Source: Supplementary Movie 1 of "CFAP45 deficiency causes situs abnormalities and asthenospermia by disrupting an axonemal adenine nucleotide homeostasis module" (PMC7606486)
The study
The authors look for the genetic cause of suspected motile ciliopathies in people, and study CFAP45, a protein of the axoneme (the microtubule core of cilia and sperm tails), in human, mouse, pig and planarian material. Part of the work compares how sperm tails beat with and without CFAP45.

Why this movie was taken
It is the reference recording, live sperm from a healthy human donor, to be set against Supplementary Movie 2 (sperm from an affected individual). There is a single panel in greyscale transmitted light with no fluorescent marker; the exact contrast method is not stated. Sperm for the human analyses were purified by swim-up in human tubal fluid medium; whether this applies to this exact clip is not spelled out. Recorded at 120 frames per second and described as shown at original recording speed; 256 frames, so about 2 s if every frame was kept. No clock or scale bar is printed.

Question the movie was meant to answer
How do the flagella of healthy control human sperm beat, and how do the cells move?

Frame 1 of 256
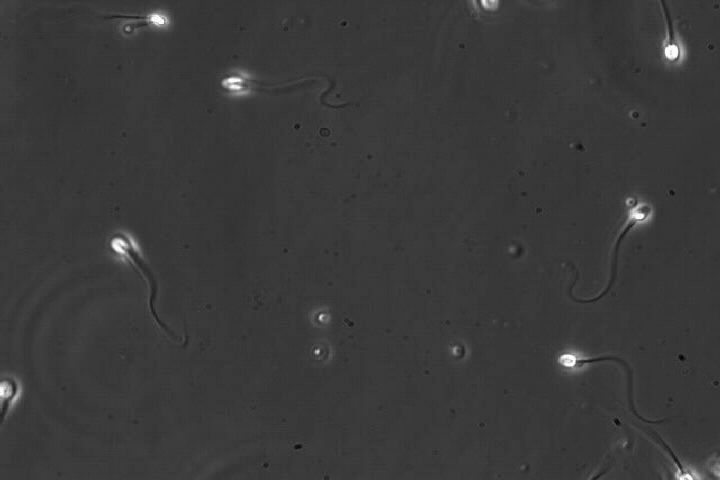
These are human sperm, each a compact head carrying condensed DNA and a single long flagellum that drives it. Behind the neck, mitochondria wrap the midpiece; beyond it, glycolytic enzymes along the principal piece supply much of the ATP. Inside runs the axoneme, nine doublet microtubules around a central pair. Dynein arms on one doublet walk along its neighbour, and because the doublets are tethered, sliding becomes bending. Dyneins active on alternating sides send bends from neck to tip, and drag on the fluid pushes the cell head-first. In other work, CFAP45 lies inside the doublets, so its loss could alter the beat without removing the motors. This control recording sets the normal waveform for comparison with the affected man's sperm.

At this instant, the flagella are bent to different degrees and in different shapes, as expected if each cell beats on its own rhythm. Several carry opposing curves, with the sharpest bend in the distal half and a straighter stretch behind the head, consistent with waves growing toward the tip, where the tail is thinner and more flexible. The heads point in various directions, with no shared heading. One still cannot prove beating or progress; later frames must show bends travelling and heads advancing.

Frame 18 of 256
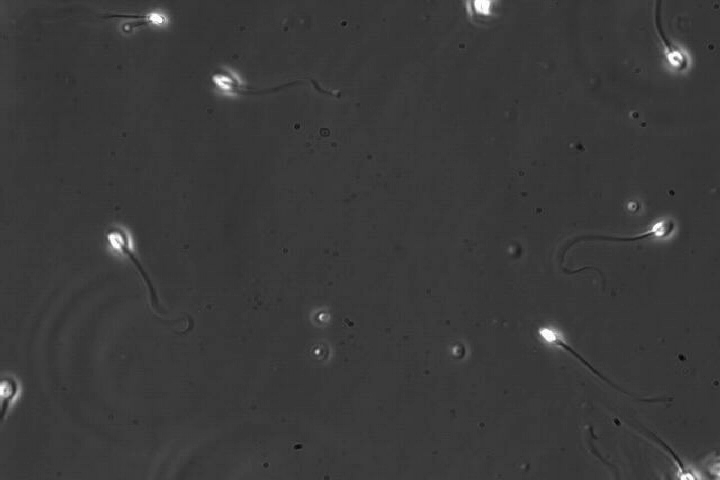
The flagella are actively propagating bends, and at least some turn that into forward swimming, which the first frame could not show. In the cell nearest the round floating particle, the distal curve runs out, the tail nearly straightens, then an opposite bend forms behind the midpiece and travels tipward. That is roughly half a cycle of the visible waveform in about 0.14 s, if every frame was kept. Dynein activity probably switches from one side of the axoneme to the other to make this reversal.

This cell and the one below it move by about one to one and a half head lengths, partly sideways, their heads swinging as each tail pushes. Their heads also change between broad and narrow outlines, as a flattened head would if the cell rolled, though tilting could explain it. Two other beating cells, upper left and left, advance much less, perhaps because of surface contact. A cell at the top edge whose tail looks folded back, and another partly cut off by the left edge, stay put, so even this healthy sample includes immotile or poorly motile sperm.

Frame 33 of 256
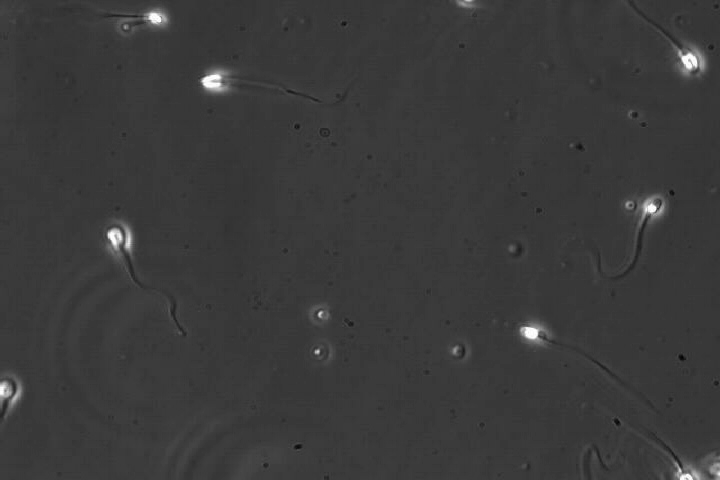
Dynein activity has reversed again, so the cell nearest the round particle is just short of one full cycle since the start. Its previous bend runs off the tip, and an opposite bend rises behind the midpiece, deepening into a broad U. Nearly one cycle in about 0.27 s means roughly three to four per second if every frame was kept. The head mainly recoils and turns, so this half-cycle redirects the cell more than it advances it.

The cell below gains ground unevenly: its head stays almost in place while an S-shaped bend develops, then moves about a head length forward as the bend passes tipward and the tail straightens. Thrust probably varies with beat phase. Its head broadens and narrows again, which fits rolling but does not exclude tilting.

The upper-left cell keeps advancing by about half a head length, the same slow pace as before, so it is swimming steadily rather than stuck. The left-hand cell keeps beating with its head nearly fixed, perhaps held at the surface; the folded-tail cell is still immotile.

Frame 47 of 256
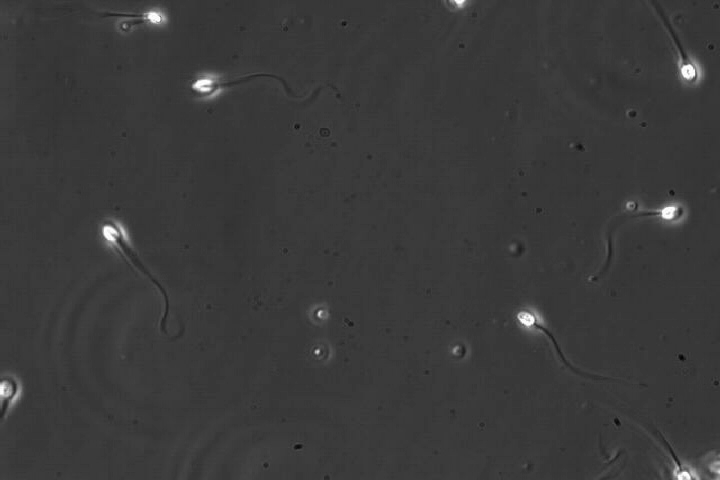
Dynein-driven bending in the cell beside the round particle reverses again: its broad U travels tipward and runs off, while an opposite bend rises behind the midpiece. That bend reaches the tip as a small hook, the tail nearly straightens, and about 0.08 s after it first rose, if every frame was kept, a second bend grows behind the midpiece on the same visible side. Doublet sliding should alternate sides, so a bend in between probably lay edge-on to the view as the cell turned; counting visible reversals may therefore underestimate the beat rate. The head advances by roughly a head length or less and swings through a large angle, so much of this work still goes into turning.

The cell below gains little as its arched bend forms, then more as that bend leaves the tip, supporting uneven thrust within each beat. Its head narrows and broadens again, which fits rolling.

The upper-left cell carries several alternating curves and creeps forward. The left-hand cell's head now shifts slightly forward and narrows as a bend reaches its tip, so my suggestion of firm surface attachment looks weaker; it may be only loosely held. The folded-tail cell remains immotile.

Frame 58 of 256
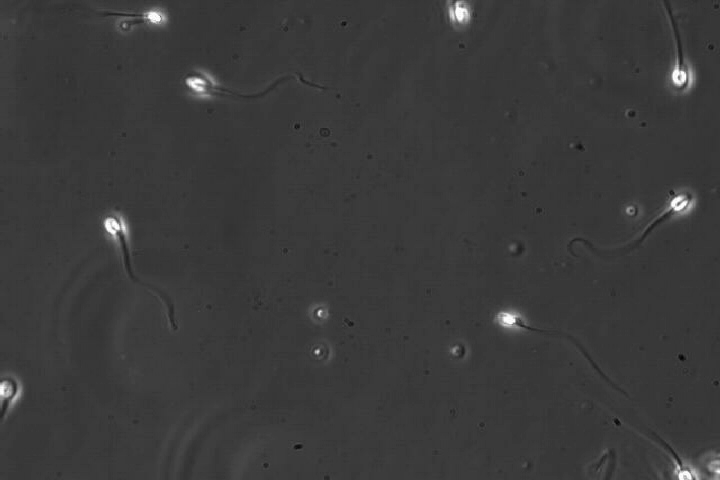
The axoneme reverses bending locally rather than along its whole length at once. In the cell beside the round particle, the new bend behind the midpiece appears while the older one is still moving tipward, so dyneins on opposing sides are probably active at different levels. The older bend tightens into a hook within about 0.09 s, if every frame was kept; tapering outer dense fibres, known from other work, would make the distal tail more flexible. Its head advances by about half a head length while turning.

The cell below repeats its uneven stroke: its head gains almost no ground while the bend deepens, then moves about a head length forward as that bend leaves the tip. The left-hand cell holds its distal hook for about 0.07 s, then quickly forms an opposite curve and creeps forward, which favours an interrupted beat over firm attachment. The sperm that had been half hidden at the top edge moves further into view head-first; the folded-tail cell remains immotile.

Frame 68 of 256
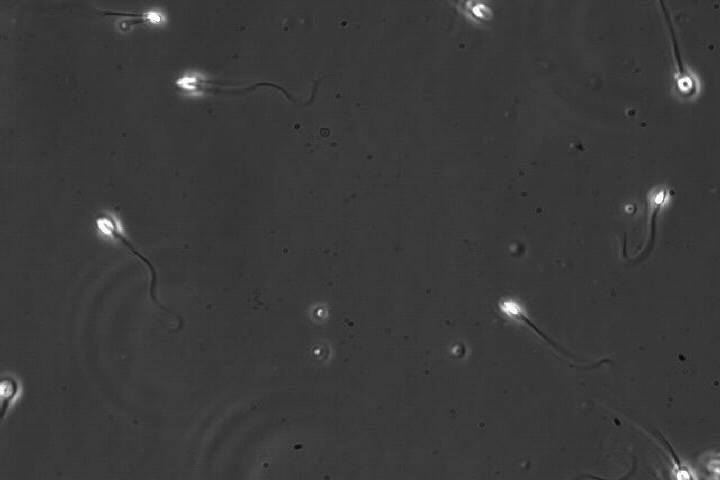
The flagellum beside the round particle goes through its reset phase, costing the cell ground instead of gaining it. Its old distal hook runs off the tip and the tail nearly straightens. The bend behind the midpiece, already started in the previous frame, then deepens into a tight J within about 0.06 s, if every frame was kept. Dyneins on one side probably dominate the proximal axoneme here. With no matching opposite bend, the fluid's reaction pulls the head back about one head length, past a stationary speck, and turns it. The distal tail blurs and sharpens again while the head narrows, so this beat probably leaves the focal plane; that strengthens the rolling interpretation over simple tilting.

The cell below again recoils slightly as its arch deepens, then swings forward as the bend exits. The upper-left and left-hand cells creep forward on tipward-moving curves, the latter curling its tip into a near loop. The folded-tail cell remains immotile.

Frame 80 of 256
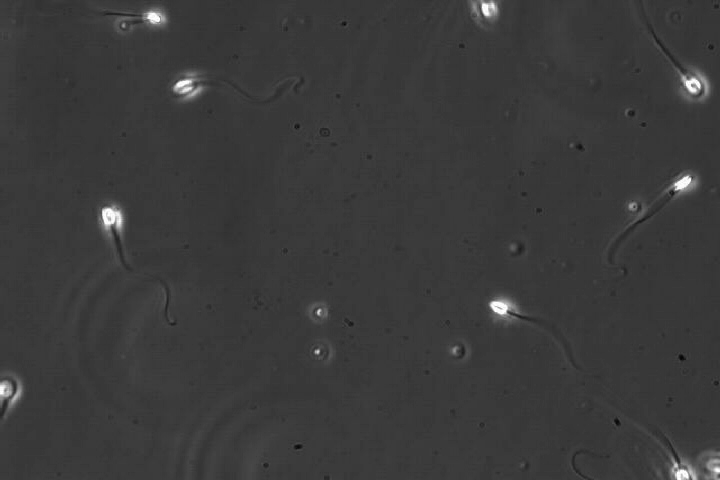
The flagellum beside the round particle now wins back the ground it lost. The tight J moves tipward while an opposite bend rises behind the midpiece, and the head advances fastest while the tail carries both curves as an S. It moves about one head length, past the stationary speck it had recoiled from, then slows as the tail straightens to a small distal hook. Two opposing bends probably balance sideways forces and leave more net forward thrust, which a lone proximal bend cannot do.

The upper-left cell gives the best sign yet of a three-dimensional beat: its curves briefly collapse into a nearly straight line with a bright dot, then reappear, while the head turns from narrow to oval. The bending plane was probably seen edge-on, fitting rolling.

The cell below gains a little as its old bend exits, then mostly swings sideways as a new arch forms. The left-hand tail straightens, then forms an S and swings its head with little progress. The folded-tail cell remains immotile.

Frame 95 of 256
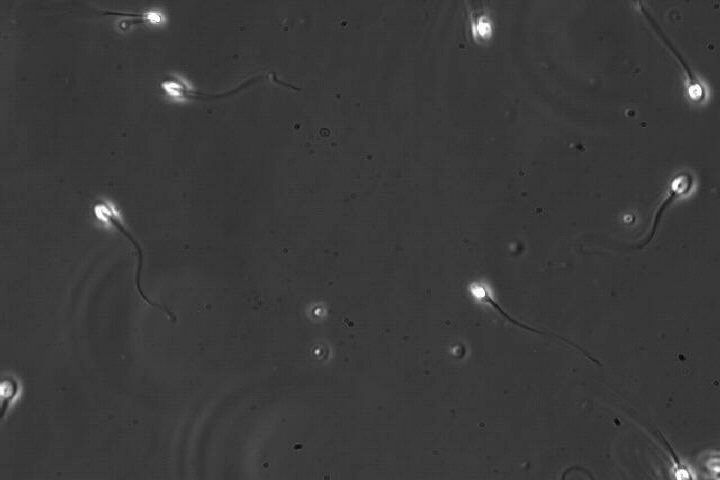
The cell beside the round particle repeats its costly cycle and ends with almost no net progress. Its head recoils about one head length while the tail blurs and a bright dot runs along it, then regains the ground as a proximal bend rises opposite a fading distal one. The head broadens as this happens, so the flagellum again probably leaves the focal plane while the cell rolls. The particle drifts toward the side the tail sweeps to while nearby specks stay put, suggesting that the flagellum drags fluid with it.

The cell below advances well over a head length, stalling only while its arch deepens. Its tail straightens twice about 0.08 s apart, if every frame was kept, with a similar arch between, so it probably beats faster than its neighbour.

The upper-left cell's curves flatten again to a line with a bright dot, supporting a three-dimensional beat. The left-hand cell holds its distal hook, then forms an S and creeps forward. The folded-tail cell remains immotile.

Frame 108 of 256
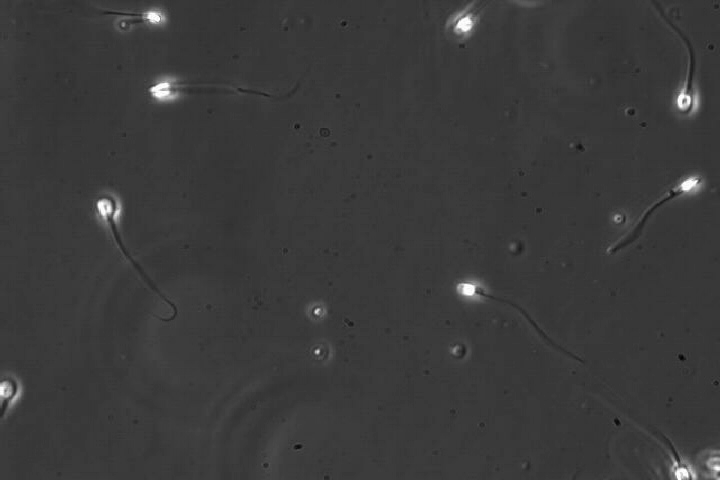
The beat of the cell beside the round particle now turns out of the viewing plane, the strongest evidence yet for a three-dimensional waveform. Its distal half fades, then the tail appears as a short, straight rod with a bright end before lengthening again with shallow curves. Axonemal doublets slide but do not shorten, so this is foreshortening: the bends are probably edge-on. The head stays narrow meanwhile, fitting a roll of head and tail together. The head barely moves, then gains about half a head length. The round particle drifts rearward, fastest early on, probably in flow from the tail.

The cell below recoils slightly as its arch forms, then surges well over half a head length as the tail straightens, about 0.1 s after its last straightening if every frame was kept. If each straightening marks a half-beat, this cell runs near five visible beats per second.

The upper-left cell's curves deepen, then flatten again as it creeps forward. The left-hand cell holds its distal hook and hardly progresses; the folded-tail cell remains immotile.

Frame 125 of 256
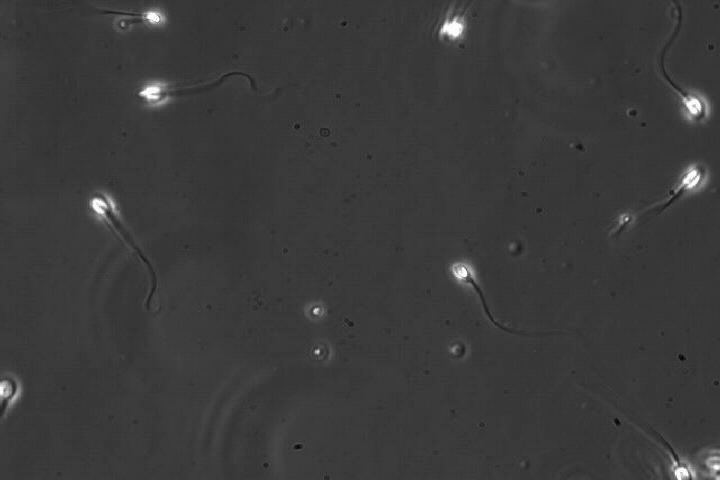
The cell beside the round particle leaves its edge-on phase by carrying a deep bend tipward, but gains almost nothing. Its tail opens into an S and the head advances less than half a head length, then slips back as the proximal curve reverses and the distal half fades and foreshortens again. The head is broad this time, not narrow, so rigid rolling of head and tail together is too simple; the flagellum probably also bends out of plane by itself. The round particle is pushed aside by the passing bend, then drawn headward, showing drag or direct contact.

The cell below stalls while its arch travels tipward, then advances about a head length as the tail straightens and an opposite bend forms behind the midpiece. This reversal supports reading its roughly 0.09 s interval as a half-beat.

The upper-left cell advances about half a head length on steepening tipward waves. The left-hand cell releases its hook, passes an S-shaped wave and creeps forward.

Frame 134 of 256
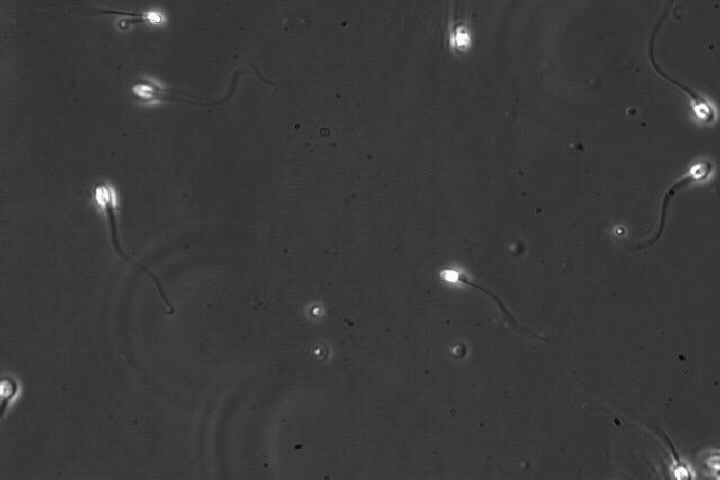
The flagellum beside the round particle comes back into the viewing plane and rebuilds a balanced S, so its cell begins to regain ground. Over about 0.075 s, if every frame was kept, a shallow distal curve deepens and moves tipward while an opposite bend grows behind the midpiece. The head mostly swings sideways at first and starts forward, by less than half a head length, only once both curves are well developed; this supports opposing bends giving more useful thrust. The particle is displaced in the direction of the sweep, quickly at first, then the tail tip separates from it, so firm attachment is unlikely.

The cell below also swings before advancing: its curve flattens, the tail looks shorter and the head narrows, fitting a roll toward edge-on, then it gains about half a head length as a shallow curve reforms.

The upper-left tail flattens and redevelops deep curves as it creeps forward. The left-hand cell opens its hook into an S and gains about half a head length while its head broadens, so its interrupted beat can still drive real progress. The folded-tail cell remains immotile.

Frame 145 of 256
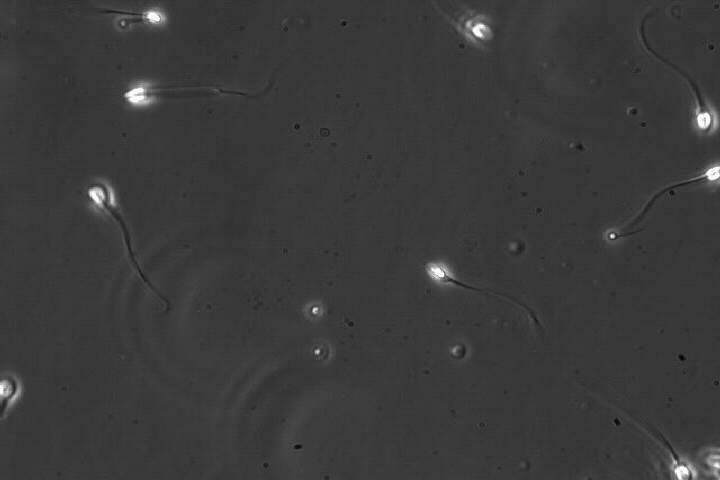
The flagellum beside the round particle delivers a strong stroke, gaining most of a head length. Over about 0.09 s, if every frame was kept, its bend deepens, travels tipward and folds into a sharp V, probably helped by the flexible distal tail and an oblique view. The head barely advances while the bend deepens, then moves fastest as it nears the tip behind a straightening tail. Thrust therefore does not need two matched curves, as I suggested; a bend travelling tipward can be enough. A shallow new bend then rises behind the midpiece on the same visible side as the folding one. As in the earlier same-side pair, an opposite bend between them probably lay edge-on while the cell rolled. The particle is pushed rearward only as the fold reaches it, fitting contact or close-range flow.

The cell below advances early, stalls while its arch deepens, then gains slightly as it flattens. The upper-left tail flattens proximally into a line with a small dot, again fitting an edge-on view. The left-hand cell holds its tip hook, which then shrinks, with little progress. The folded-tail cell stays immotile.

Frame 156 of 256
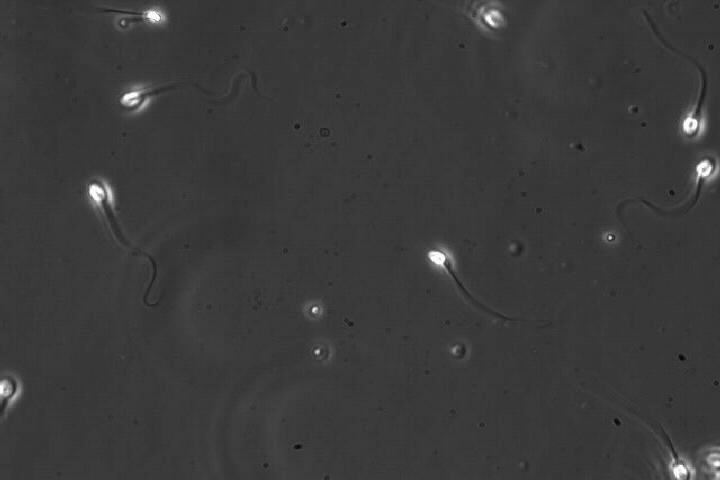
The cell beside the round particle starts its next half-beat and pays for it with a recoil. Its sharp distal fold opens, the following bend deepens and moves tipward, and an opposite bend rises behind the midpiece. The head holds its ground, then slips back more than half a head length, fastest at the end, as that proximal bend deepens and the distal tail fades, probably out of focus. An S shape therefore does not guarantee thrust, contrary to my earlier suggestion; bend size, phase and plane probably matter too. The particle stays put as the tail leaves, so it was not attached.

In the upper-left cell, a tight kink emerges where the dot lay and grows into deep tipward curves, strongly supporting a bend first seen edge-on. Its head creeps forward.

The cell below reverses its curve in about 0.09 s, if every frame was kept, mostly swinging its head sideways. The left-hand tail passes an S and curls its tip with little progress; the folded-tail cell remains immotile.

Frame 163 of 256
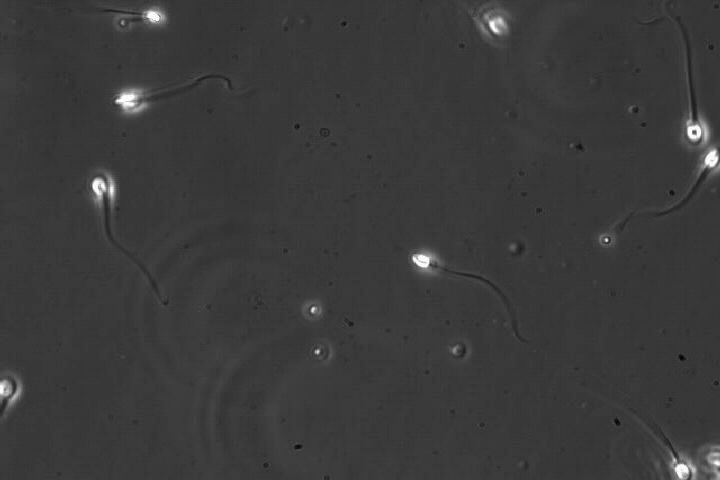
The axoneme beside the round particle finishes its half-beat and regains much of the ground just lost. Its distal curve tightens into a hook, folds into a sharp V and shrinks toward the tip, within about 0.06 s if every frame was kept. The head stalls at first, then gains about half a head length, fastest as the fold nears the tip and the tail behind it straightens, and narrows meanwhile, fitting a roll. A shallow new curve then rises behind the midpiece. The particle shifts rearward while a gap to the tail is still visible, so flow alone probably moves it.

The cell below gains most of a head length while its old bend runs out and an opposite arch rises, so a growing arch need not stall it, as earlier beats suggested.

The upper-left cell creeps forward as its deep curves run off. The left-hand tail rapidly opens its hook, with a small head advance. The sperm above the particle's cell also advances on a tipward bend, narrowing the gap between their heads. The folded-tail cell remains immotile.

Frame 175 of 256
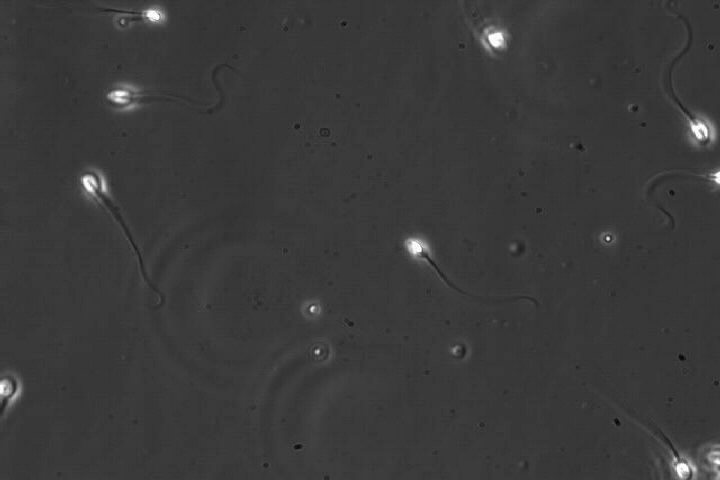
The left-hand cell now shows that its beat is also three-dimensional. For about 0.03 s, if every frame was kept, its distal tail pales and narrows until only a faint trace links the dark proximal part to a small curl at the tip, and then it darkens again. The faint stretch has probably left the focal plane while both ends stay near it. The head stalls during this phase, then gains about half a head length as the proximal tail straightens behind a tip hook.

The cell beside the round particle deepens a bend, passes it tipward and reverses behind the midpiece, swinging its head along the field edge; with the head partly out of view, progress cannot be judged.

The cell below stalls while its arch flattens and fades, then moves about half a head length, largely sideways, as an opposite curve forms. In the upper-left tail a distal kink opens into deep curves while the head creeps forward. The sperm entering from the top advances early, then stalls. The folded-tail cell remains immotile.

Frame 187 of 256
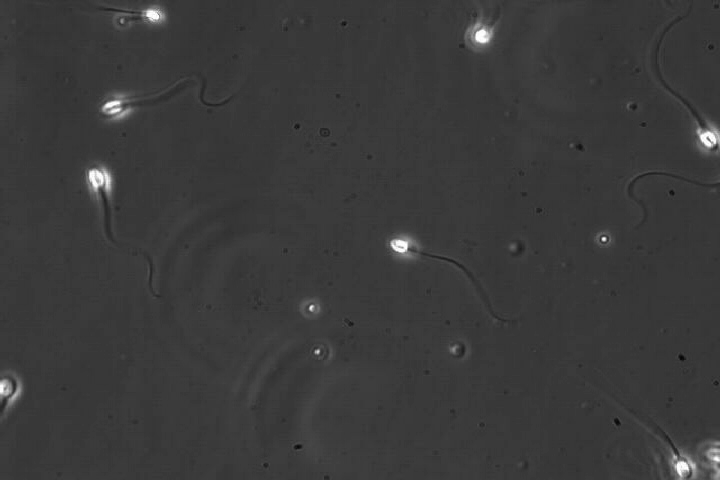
The axoneme of the cell leaving the field beside the round particle folds its distal bend into a V that runs off the tip, and a bend on the same visible side re-forms within about 0.1 s, if every frame was kept. This repeats the same-side pairs seen in this tail before, so a roll that hides or flips the bend in between is likelier than a sudden faster beat; its head has left view and cannot decide.

The cell below first recoils about a third of a head length as its tail straightens and seems shorter. It then advances about one head length in roughly 0.05 s as an opposite arch rises behind the midpiece and the older bend exits. Its head changes from pointed to a clear oval, fitting a roll during this power phase.

The upper-left tail flattens to a line, then reopens into deep curves. The left-hand tail forms an S whose middle fades while both ends stay visible, supporting an out-of-plane beat. The top sperm mainly swings sideways; the folded-tail cell remains immotile.

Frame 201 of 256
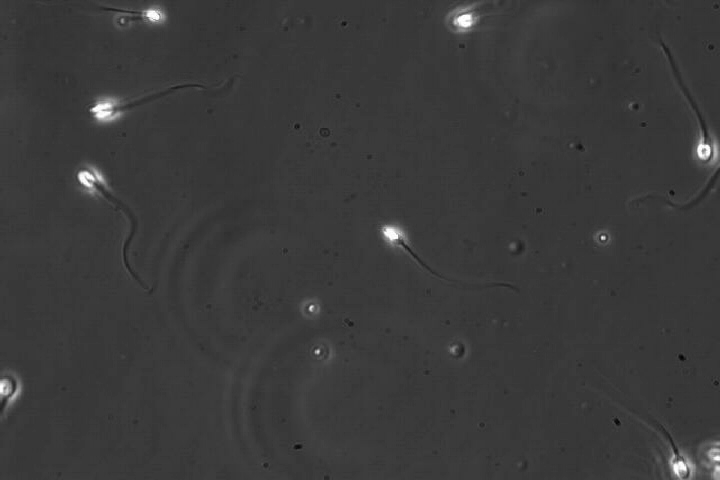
The axoneme of the cell below the particle's cell completes a reversal, but most of the work goes into turning the head. The head swings sideways as its arch moves tipward, nearly stalls, then swings back about one head length in roughly 0.06 s, if every frame was kept, as an opposite bend rises behind the midpiece and the old one hooks and runs off. Net gain is under a head length. During the stall the head narrows and the tail just behind it briefly fades, so even the proximal flagellum probably leaves the focal plane.

The tail of the cell that left the field reverses its curve in about 0.12 s. Its half-beat is thus close to earlier ones, so a roll now explains the last interval better than faster beating.

The left-hand cell pauses with a nearly straight proximal tail, then quickly builds an S that mainly turns its head. The upper-left and right-hand sperm each gain about half a head length as their bends move off or flatten. The folded-tail cell remains immotile.

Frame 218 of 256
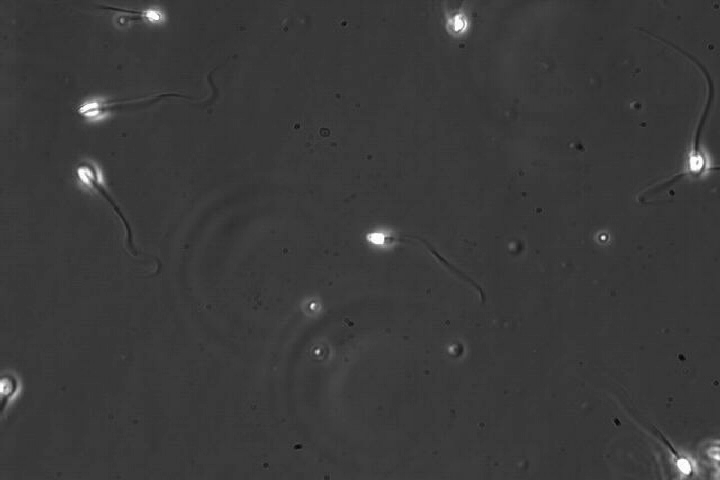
The axoneme of the cell below the particle's original neighbour, now in mid-field, completes another reversal, first turning the head and then driving it. A tight bend forms behind the midpiece while the head rotates and recoils slightly. The bend then runs tipward as an opposite arch replaces it, and the head gains about one head length within roughly 0.07 s, if every frame was kept. Net gain is less. Its head broadens, then brightens and narrows as the tail just behind it fades, again fitting rolling.

The right-hand sperm also beats out of plane: the middle of its tail vanishes, leaving an isolated tip, before a long arc reappears. The departed cell's tail sweeps across this sperm's head and folds at its tip, yet the head advances steadily, so the two may only overlap in depth.

A kink again grows from the flattened upper-left tail as its head gains about half a length. The left-hand tail curls into a held hook without clear progress; the folded-tail cell remains immotile.

